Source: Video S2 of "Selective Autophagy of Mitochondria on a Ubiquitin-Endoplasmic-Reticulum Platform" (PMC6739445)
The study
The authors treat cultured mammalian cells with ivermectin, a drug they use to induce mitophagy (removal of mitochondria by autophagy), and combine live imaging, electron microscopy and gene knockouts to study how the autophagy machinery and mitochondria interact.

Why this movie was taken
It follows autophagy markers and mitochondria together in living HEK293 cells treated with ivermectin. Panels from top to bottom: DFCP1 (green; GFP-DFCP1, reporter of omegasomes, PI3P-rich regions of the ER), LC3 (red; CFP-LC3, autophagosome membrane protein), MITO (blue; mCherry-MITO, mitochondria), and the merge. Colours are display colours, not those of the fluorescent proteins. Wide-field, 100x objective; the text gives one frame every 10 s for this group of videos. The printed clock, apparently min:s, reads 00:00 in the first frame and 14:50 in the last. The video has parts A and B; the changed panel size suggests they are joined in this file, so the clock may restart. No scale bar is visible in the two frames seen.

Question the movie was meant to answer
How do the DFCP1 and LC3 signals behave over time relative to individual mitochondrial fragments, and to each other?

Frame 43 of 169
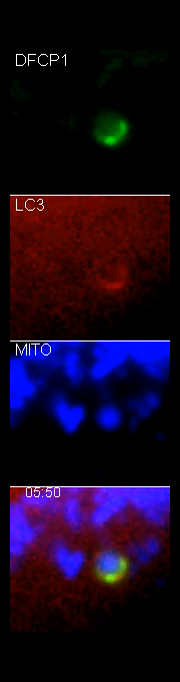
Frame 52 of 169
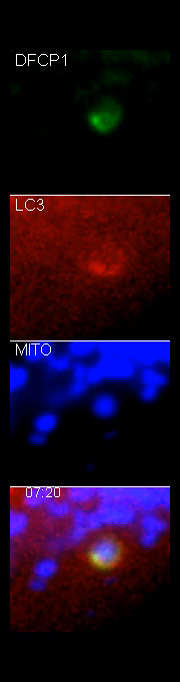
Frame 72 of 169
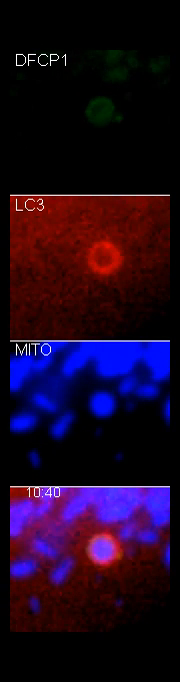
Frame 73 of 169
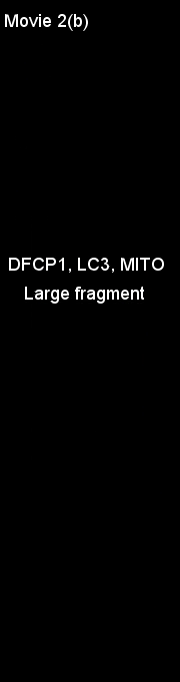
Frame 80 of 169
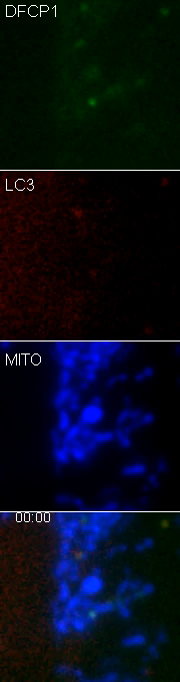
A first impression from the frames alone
Omegasome makes a last DFCP1 burst around LC3 ring completion, then withdraws, on both cargos. Seen: on the small fragment, DFCP1 is strong at 06:00-06:50. It sinks to a dim, nearly even disc at 07:40, then re-brightens as a ring with knots at 08:20 and is still strong at 09:10. LC3 goes from an incomplete C to a full ring over the same minutes. DFCP1 is nearly gone at 10:40. On the large body, DFCP1 dips at 11:00 and is a bright ring at 11:40. LC3 settles into a ring by 12:50, and DFCP1 then retreats. Dip and resurgence are therefore not unique to large cargo, and in both cases the final burst lies close to LC3 ring formation. Inference: a late PI3P burst could drive the final expansion or closure of the rim instead of marking only the start. The order differs slightly: the small fragment's ring precedes its DFCP1 peak, and the large body's ring follows it. Tilt of a cup toward the viewer could mimic part of this. The background does not predict a terminal burst.

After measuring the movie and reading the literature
Cradle marker fades, flares, then leaves wrapped mitochondrion
In both filmed events, the marker of the membrane cradle that wraps a damaged mitochondrion faded, flared again at about the time the wrapper became a full ring, and then left; why it flares was not tested.

Nothing here tests PI3P, closure or cause: there is no closure marker, no inhibitor, and DFCP1 was never filmed with ATG13. What can be judged is whether DFCP1 truly falls, recovers and leaves as LC3 becomes a ring.

It does so in 2 of 2 events. On the large body, DFCP1 drops from about 48k to 26k at 11:10, rebounds to 56k at 12:00 and is at 22k from 13:50. The result is the same in four aperture sizes, far above the roughly 2k scatter of random apertures, and whole-field sharpness is identical at trough and peak. On the small fragment it falls 36%, returns by 08:50 and is at a quarter by 10:40. That event is weaker. An earlier dip there is wholly a focus effect; only 20-25% of the main dip survives correction, while the LC3 arc turns about 160 degrees. So 1 of 2 events is convincing.

Other results narrow the reading. LC3 also dips in the large body, after DFCP1, as pieces come and go. A supposed earlier DFCP1 maximum there did not survive re-measurement, so there are two maxima, not a train of waves. The order of ring and peak differs between the two events, and a ring-like LC3 outline appears early in the large body.

DFCP1 is absent from the two other movies opened, but ATG13, which acts upstream, ends with a late flare and then loss in both (2 of 2). In one it doubles after an LC3 ring is visible. In the other it gives its largest flare of the frames measured on an already complete optineurin ring, then goes. The paper's Fig S4A pictures this flare without comment that I found.

The best account is a last wave of recruitment of the initiation machinery, then normal omegasome withdrawal. The nearest paper, PMC8143212, showed repeated ATG13 waves in 17 events under the same drug; final omegasome constriction is known from PMC10329651. What is left as new is small: DFCP1 itself falling and recovering. The source paper calls omegasome engagement discontinuous, yet says it did not oscillate and draws it as a plain ring. Its Fig 4B skips the trough. The reader's stronger idea, that the flare drives closure, remains untested. Volumetric imaging of DFCP1 and ATG13 with LC3 on the same fragments would decide.

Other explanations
1. Tumbling and local defocus of a cup in one focal plane, worsened by clipped blacks. About 25% as the main cause. For: in A, 160-degree turn of the LC3 arc, even-disc look, and a previous dip wholly due to focus. Against: in B, same result in four apertures, unchanged whole-field sharpness, sharp DFCP1 spot at the trough. Local tilt in B is not excluded because the target is partly saturated.

2. In B, DFCP1/LC3 pieces leave and rejoin. About 12%. For: LC3 also dips, pieces move off at 144-147, tails attach at 148-155. Against: DFCP1 falls from frame 138, before LC3; enlarging the aperture to 28 px does not recover the loss.

3. A special terminal burst tied to completion that drives the rim to expand or close (the reader's inference). About 7%. For: 2 of 2 DFCP1 events and 2 of 2 ATG13 events end with a flare then loss; in mmc5(a) it is the largest flare. Against: no closure marker or perturbation; order differs between A and B; any series of waves must have a last one.

4. Lamp flicker, bleaching, editing. About 1%: flat background in B and recovery after loss.

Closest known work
- PMC8143212 (opened): nearest. Same drug; 17 events with repeated ATG13 translocations, growing delays, number scaling with mitochondrial size, modelled as successive phagophores until LC3 covers the target. Same: repeated recruitment. Differs: ATG13 only; in the passages read, no DFCP1 trace and no largest-last flare noted. Left as new: DFCP1 itself falling and recovering (2 events, 1 strong).
- PMC10329651 (opened): DFCP1 omegasomes expand, mature, constrict and vanish, also on mitochondria. Covers the final withdrawal. No dip and second rise in the passages read.
- PMC9562894 (abstract only): omegasomes grow, shrink and disappear when the autophagosome is complete.
- PMC6739445 (opened): the source.

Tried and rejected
- First track in A lost the target at frames 63, 64, 68; re-tracked.
- Earlier DFCP1 dip in A (38-42) rejected as biology: focus predicts it.
- 'Three DFCP1 waves in B' dropped: the early maximum is not a separate peak.
- Over frames 32-67 in A, DFCP1 and mitochondrial area barely correlate (rho 0.16), so focus is not the whole story, and the focus correction is rough.
- 'LC3 is smooth' does not hold in B: it dips.
- Raw panel-offset correlation in B failed; panel-to-merge match (0.96-0.99) used instead.
- My earlier statement that mmc5 gave no useful test was too quick: it has no DFCP1 but does show the ATG13 flare.

